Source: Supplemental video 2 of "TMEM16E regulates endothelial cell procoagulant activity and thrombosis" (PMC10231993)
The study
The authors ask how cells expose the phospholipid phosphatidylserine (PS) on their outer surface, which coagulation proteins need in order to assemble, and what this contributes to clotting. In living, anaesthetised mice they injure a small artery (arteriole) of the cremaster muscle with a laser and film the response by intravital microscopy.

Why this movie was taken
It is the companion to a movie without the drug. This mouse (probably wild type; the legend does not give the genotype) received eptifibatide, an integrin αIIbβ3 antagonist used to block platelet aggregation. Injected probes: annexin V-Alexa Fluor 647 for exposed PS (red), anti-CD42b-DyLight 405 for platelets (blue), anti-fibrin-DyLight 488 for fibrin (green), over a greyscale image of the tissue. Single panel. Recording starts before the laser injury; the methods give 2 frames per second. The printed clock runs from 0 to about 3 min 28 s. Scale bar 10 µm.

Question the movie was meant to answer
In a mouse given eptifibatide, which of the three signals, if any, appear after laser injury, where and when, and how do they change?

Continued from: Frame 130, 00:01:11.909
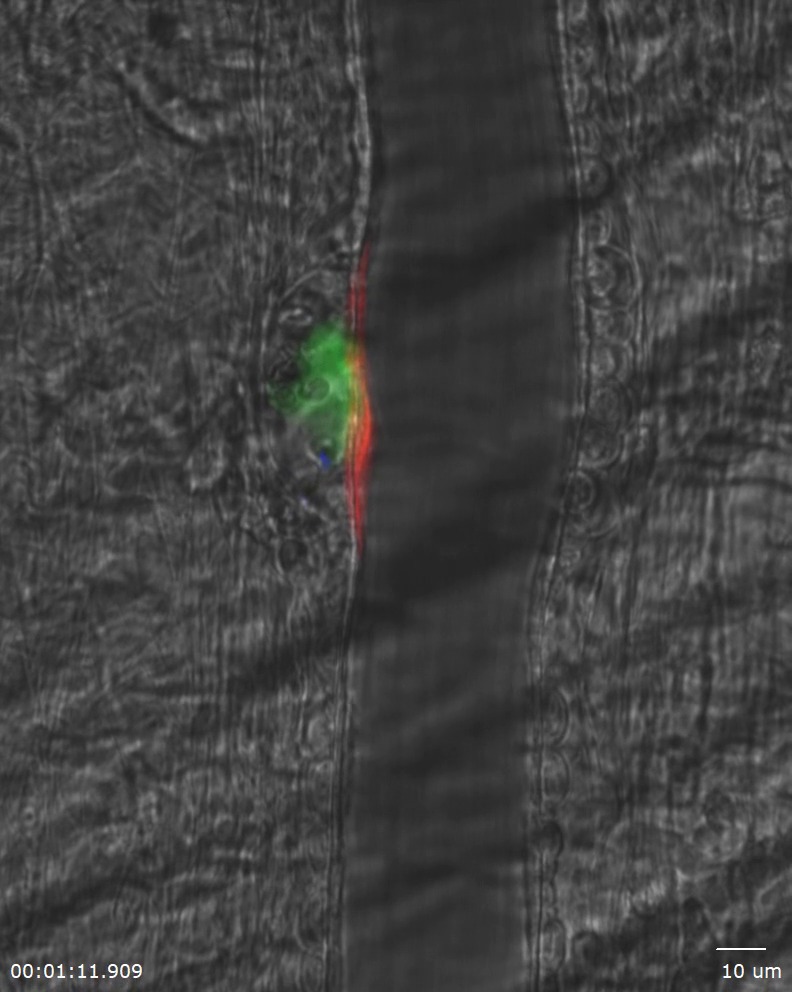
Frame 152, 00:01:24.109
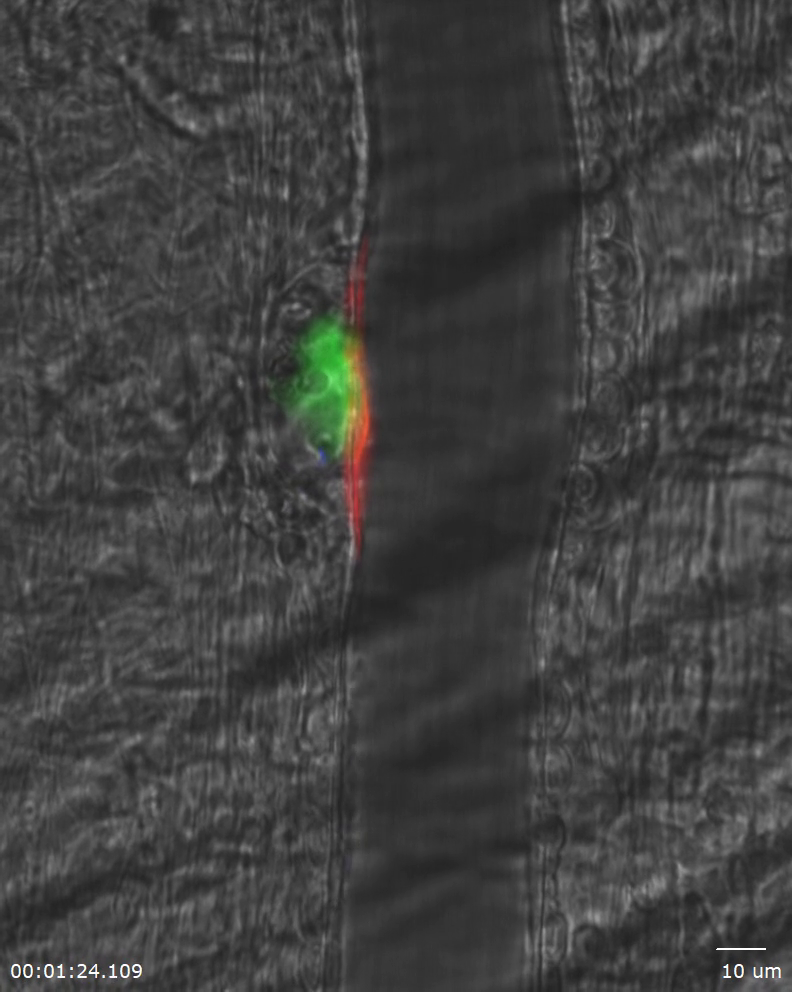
Fibrin is still accumulating within its established territory, so the wound is apparently still generating thrombin more than a minute after injury. Its signal rises by about half over these 12 seconds and fills in most clearly at the formerly dim end, where the mesh now nearly reaches the remaining platelet speck. The outer boundary barely moves, perhaps because thrombin and its tissue-factor source stay confined within the damaged wall. Delayed antibody binding could still account for part of the brightening.

The PS-exposing lining also keeps gaining. Annexin V rises by about a fifth overall and by well over a third in the half of the strip that extends past the fibrin, so overlap with brightening fibrin cannot explain it. The strip lengthens only 1-2 µm, so cells already labelled are probably exposing more PS, although slow annexin V binding could contribute.

The farther, fainter CD42b speck fades almost completely and the nearer one shrinks by about a third, through platelet loss, CD42b shedding or bleaching. Fibrin and PS therefore keep increasing while detectable platelet signal falls, which argues against a need for a growing platelet mass. The lumen remains open, about 1 µm wider.

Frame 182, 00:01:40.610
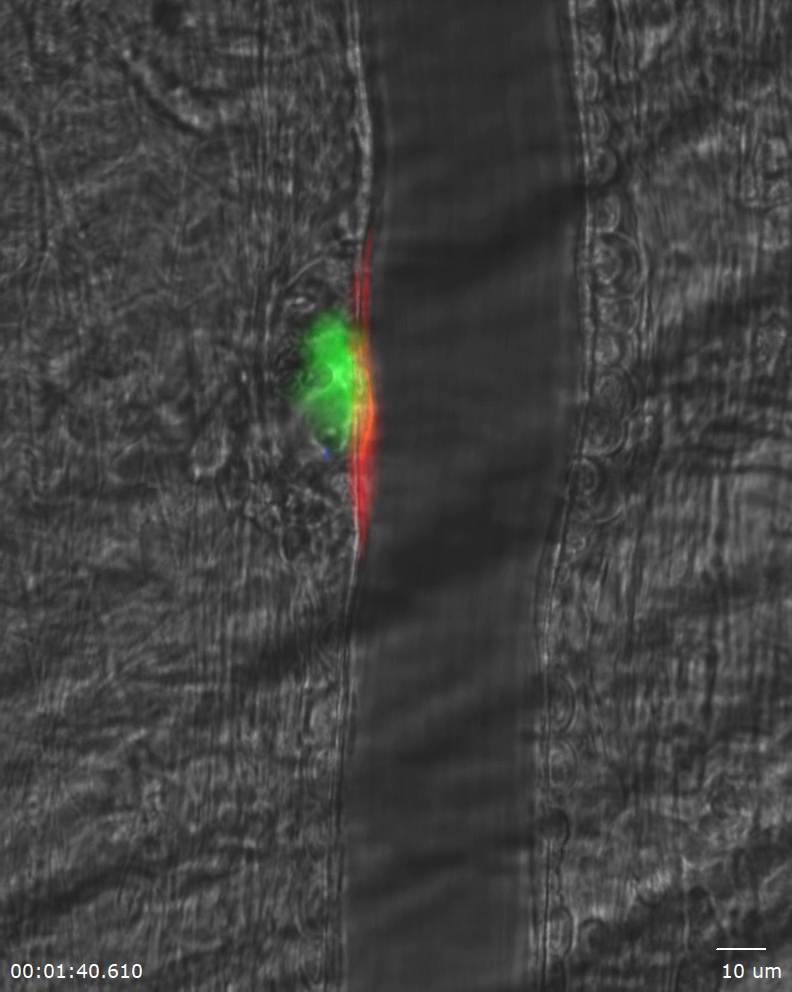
The lining next to the wound is still gaining annexin V, mostly in the half that extends past the fibrin. There its separate thin lines fill in to a fuller, slightly wider spindle, and the signal rises by more than a third. That stretch holds no detectable fibrin, so fibrin glow cannot explain the gain. The strip lengthens only 1-2 µm, so the same cells are probably exposing more PS or swelling, although slow annexin V binding or a small focus shift could contribute.

Fibrin gains about a fifth, around the ring-like body and above all along the lining, but its territory does not expand. The faint outer patch where it first appeared fades to about a third, so the fibrin is becoming concentrated toward the PS-exposing side; local loss or a change of depth could explain the fading. PS exposure alone evidently does not guarantee detectable fibrin.

Platelets still touch the vessel without accumulating. CD42b spots appear on the same wall 10-60 µm beyond the strip between 1:25 and 1:33, each for a few frames at most. One slides away from the wound at about 5 µm per second before it is lost. This matches the flow direction inferred earlier and is what brief tethers without αIIbβ3 should do. The anchored speck keeps fading. The lumen stays open.

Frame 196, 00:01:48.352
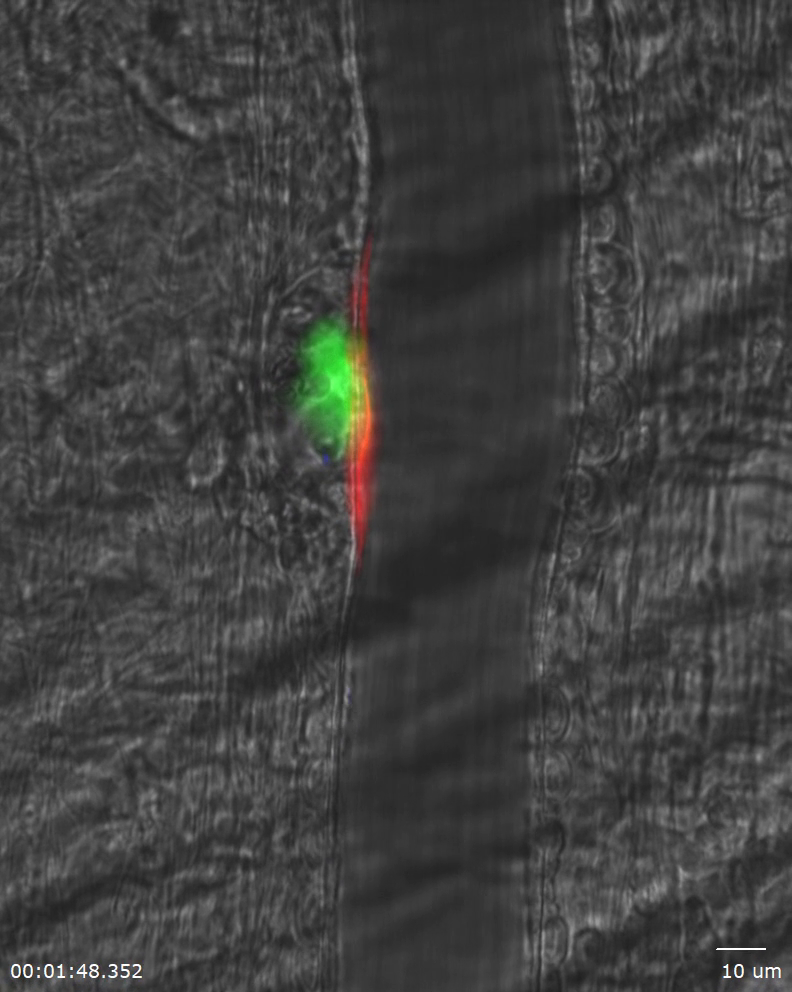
Fibrin and exposed PS are both still rising at the wound, the lining faster than the clot. Over these eight seconds fibrin gains about 5% within the same outline around the ring-like body, a slower pace than before, so local thrombin generation or antibody binding may be slowing. Annexin V gains about 8% overall and about 13% in the half of the strip beyond the fibrin, so the lining's PS exposure, or annexin V binding to it, has not reached a plateau. The strip measures roughly 65-67 µm; part of its displacement is shared by the surrounding tissue.

Platelets still do not build up. The anchored CD42b speck remains small, and a faint spot now lies on the same wall about 25 µm beyond the strip, close to where one appeared at 1:32, probably another brief tether. A pale body without CD42b signal blurs against the PS-exposing lining at 1:44 and 1:47, perhaps a passing blood cell slowed there, but it does not stay. The lumen remains open at unchanged width.

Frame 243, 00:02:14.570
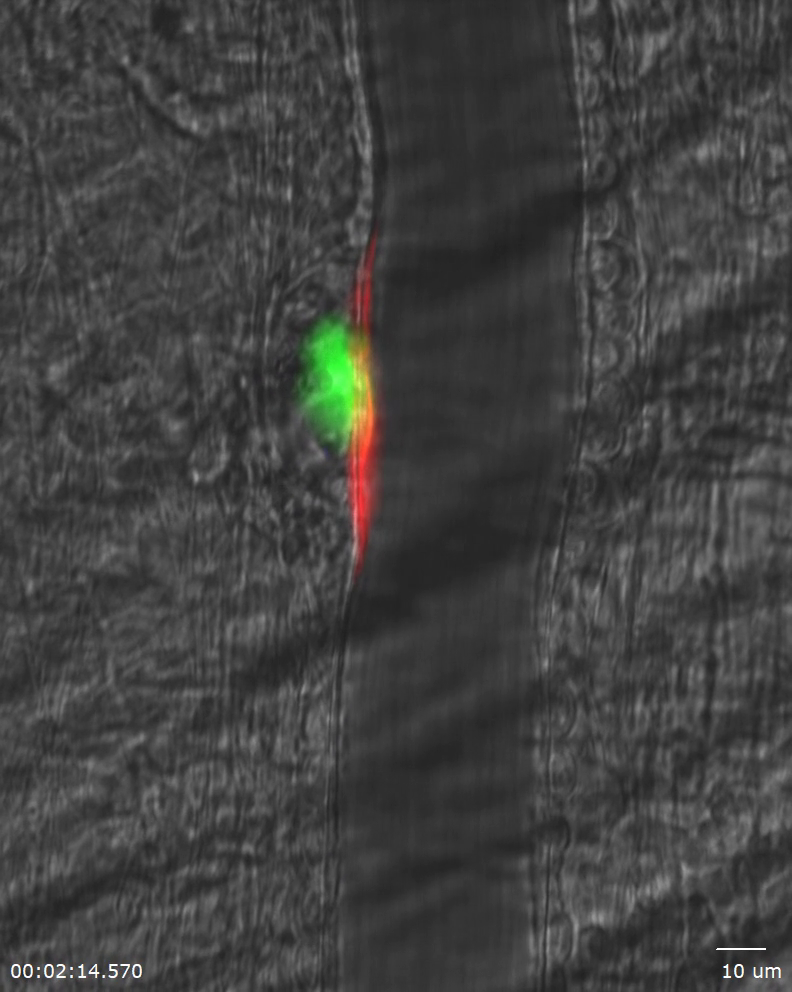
The PS-exposing lining is strengthening much faster than the fibrin beside it. Over these 26 seconds annexin V rises by about a quarter overall and by nearly 40% in the half of the strip free of fibrin, and the strip's downstream tip advances about 2 µm beyond tissue drift, to nearly 70 µm in all. Most of the gain lies in cells already labelled, so they are probably exposing more PS, though annexin V may simply still be binding.

Fibrin gains only about 11%, mainly in its core and where it meets the lining. Thrombin is probably still working at or beside the PS-exposing membranes, though delayed antibody binding or out-of-focus light could contribute. Elsewhere the deposit draws in: the faint outer patch where fibrin first appeared is no longer visible, through local loss, masking or a change in depth.

The anchored CD42b speck fades almost to nothing, and the faint spot farther along the wall is gone. PS exposure and fibrin thus increase with hardly any detectable platelets, while blood still fills an open lumen at most about 1 µm wider.

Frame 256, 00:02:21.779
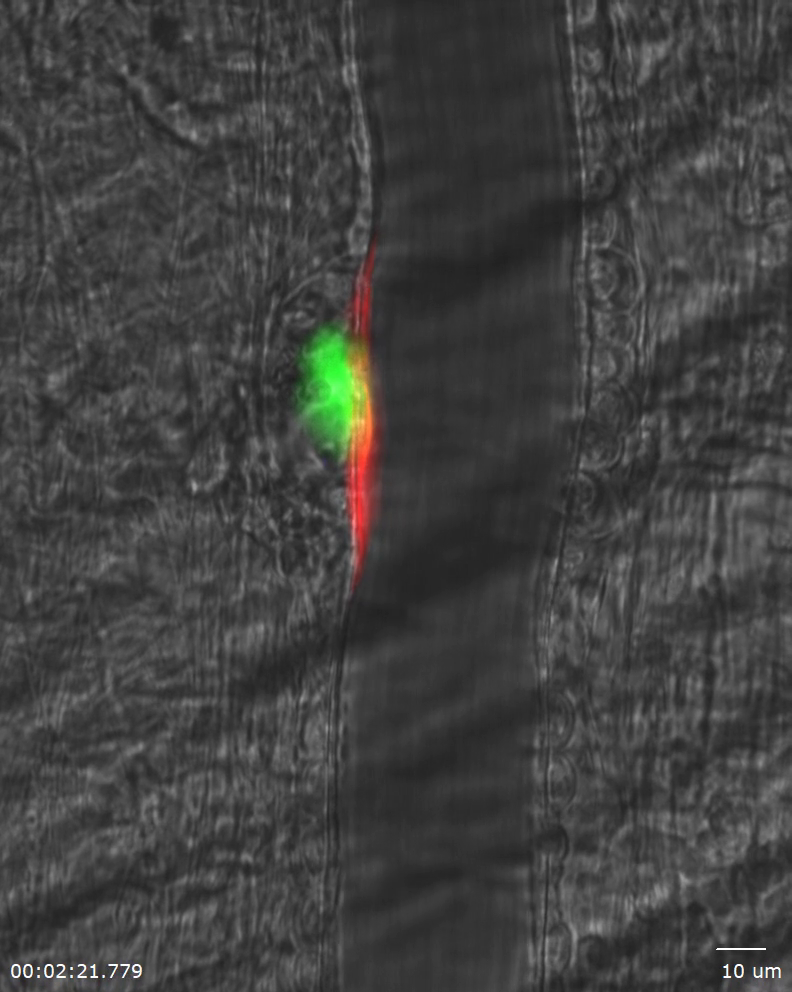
The lining is still raising its PS signal while the fibrin beside it has almost levelled off. Over these seven seconds annexin V gains about 6% overall and about 9% in the half of the strip free of fibrin; fibrin gains only about 2%, close to the limit of what can be measured. The mesh stays packed around the ring-like body, which remains in place, probably a trapped red cell or damaged wall cell. Fibrin still overlaps the middle of the annexin V strip, while both ends of the strip stay free of it.

The downstream tip reaches about 1 µm further along the wall after tissue drift. This fits the slow lengthening of the previous interval, but so small a step could also be the thin margin of a labelled cell becoming bright enough to see, rather than newly recruited endothelium.

The interval is too short to show whether thrombin generation has stopped. The CD42b speck is barely detectable and no new platelets settle, so PS exposure grows and fibrin persists without a platelet mass. The lumen remains open.

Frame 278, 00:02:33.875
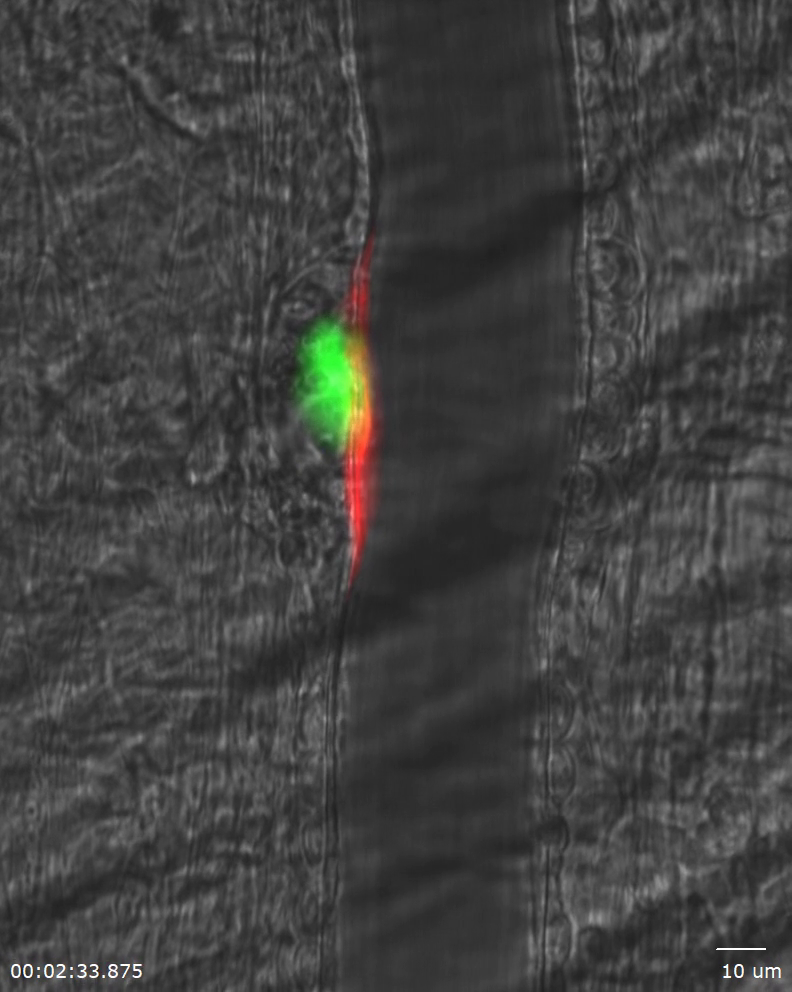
The lining beside the wound keeps building up exposed PS more than two minutes after injury, while the damaged wall adds only a little fibrin. Over these 12 seconds annexin V rises by about 7% and fibrin by about 4%. The mesh stays within the same outline relative to the surrounding tissue, and its added signal lies in the core around the ring-like body, which is becoming harder to make out as fibrin thickens over it or focus shifts.

The annexin V strip keeps its shape and measures about 71 µm. Its tip beyond the fibrin advances only about 1 µm, so the increase comes mostly from stretches already labelled. The injured cells probably cannot return PS to the inner leaflet and may still be losing membrane asymmetry, although continued annexin V binding to PS already exposed would look the same.

The last anchored CD42b speck fades to the limit of detection and no platelets replace it. With the lumen open at nearly unchanged width, fibrin and PS persist and still rise without a measurable platelet deposit.

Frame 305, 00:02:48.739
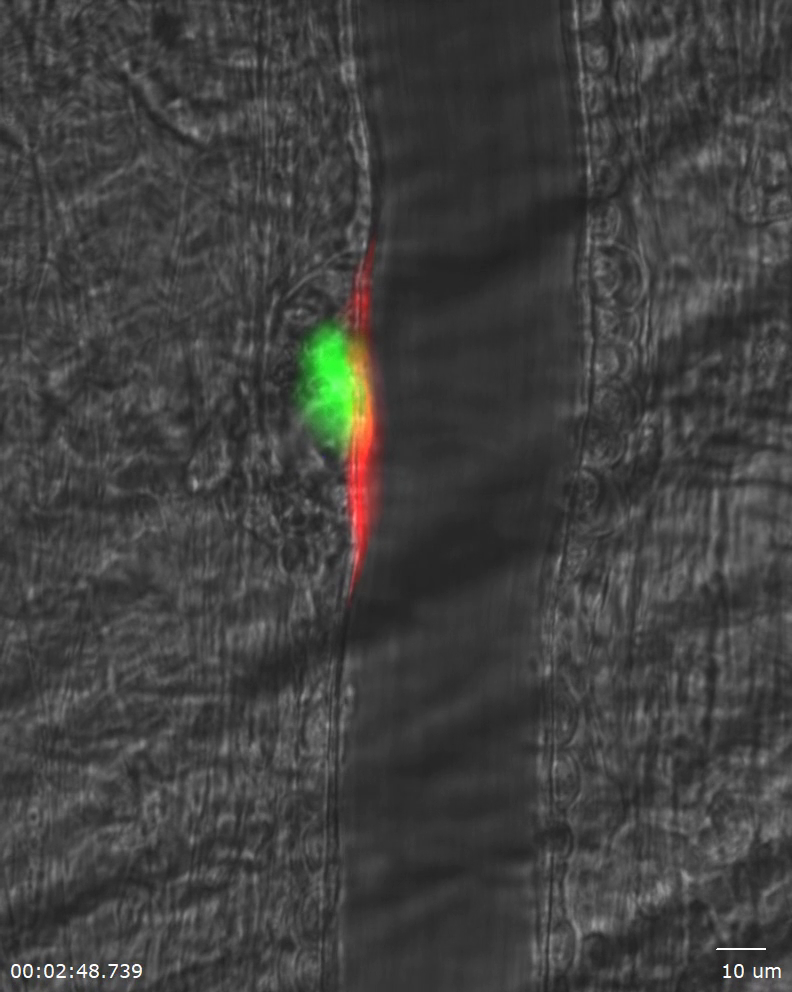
Fibrin has stopped increasing at the wound, while the PS signal of the lining still climbs. Over these 15 seconds the fibrin total is flat within about 1%, but annexin V rises by about 8% overall and 10% in the half of the strip free of fibrin. Exposed PS and fibrin have therefore come apart: either the lining's membranes no longer limit how much fibrin forms, or annexin V is still binding to PS exposed earlier.

Flat fibrin means that any addition is now balanced by loss, bleaching or exhaustion of label, or is too slow to detect; it does not show that thrombin generation has ended. The mesh looks more granular and the opposite wall's rounded profiles are sharper, so focus explains its texture better than remodelling.

The downstream tip of the strip moves about 1-2 µm beyond the drift shared by neighbouring tissue, continuing its slow advance. CD42b stays undetectable on the wound, and no platelets are seen settling from the blood that still fills an open lumen, though platelets lacking CD42b would be missed.

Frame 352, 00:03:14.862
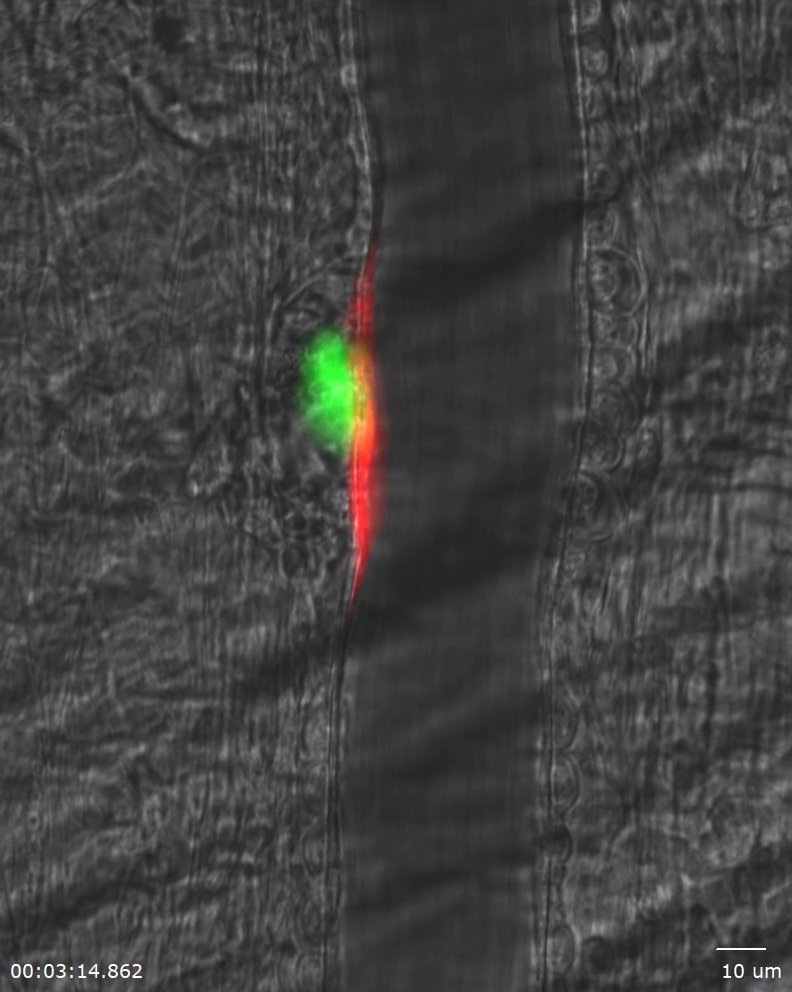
Fibrin signal is now declining at the wound while the lining's PS signal still rises. Over these 26 seconds the fibrin total falls by about 7%, throughout the mesh and with a slight retreat at its edges, although sharpness of the nearby tissue hardly changes. Limited lysis, fibrin loss or bleaching of the label no longer offset by new deposition could all do this, and they cannot be separated here. The drug-free companion movie shows a similar late fall, so it is not peculiar to a clot without platelets.

Annexin V gains about 10% overall and 15% in the half of the strip free of fibrin. The tip farthest from the fibrin advances 1-2 µm beyond the shared tissue drift, and the strip now measures about 75 µm. This could be PS exposure reaching the thin margin of an already labelled endothelial cell, or annexin V still binding there; the step is too small to show a newly recruited cell.

The fibrin does not follow the lengthening lining. Local thrombin supply and tissue factor, rather than PS alone, probably set where it forms. No CD42b-labelled platelets appear, and the lumen stays open at unchanged width.

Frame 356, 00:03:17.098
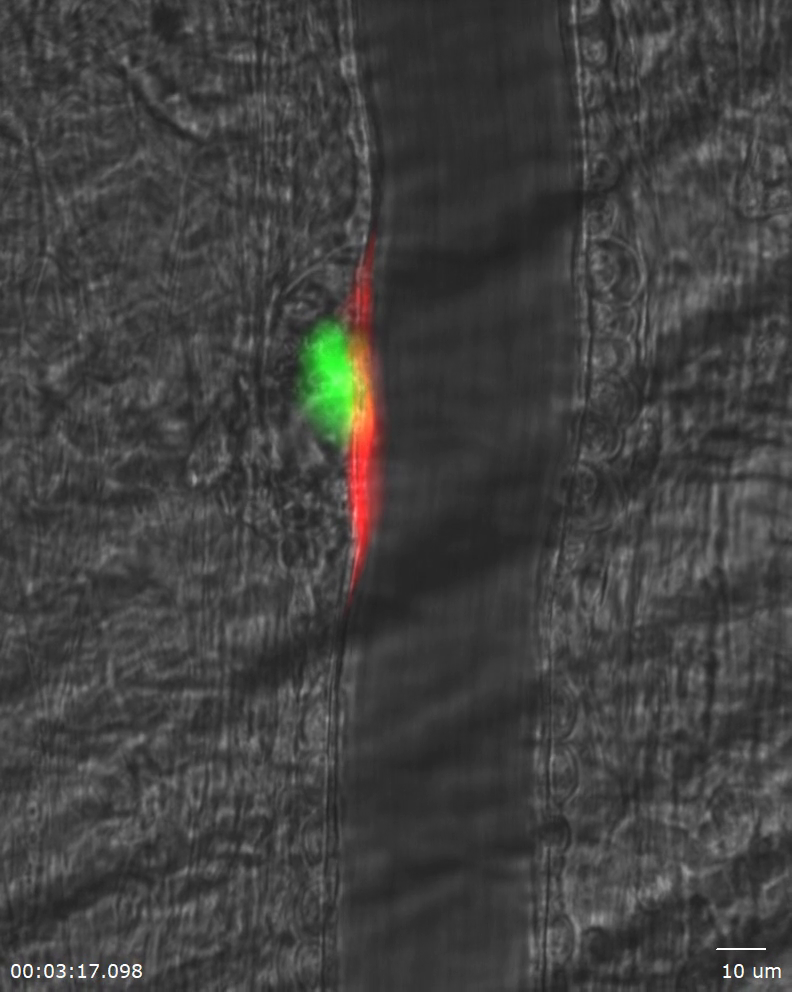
The wound is essentially unchanged over these two seconds: the damaged wall keeps its fibrin, at most 2% fainter, and the lining beside it keeps PS exposed. The fibrin mesh and both tips of the annexin V strip move together by about 1-2 µm along the vessel, and the bodies in the damaged wall move with them. This is tissue motion, probably from muscle tone or breathing, rather than spread of PS exposure or fibrin growth.

The strip stays about 75 µm long. The tissue can shift this far in two seconds, so lengthening of the strip can be judged only against neighbouring landmarks and over longer times; two seconds is too short to say whether the slow advance of its tip continues.

No CD42b-labelled platelets appear, and blood still fills an open lumen of unchanged width. The interval is too short to show whether thrombin generation has stopped.

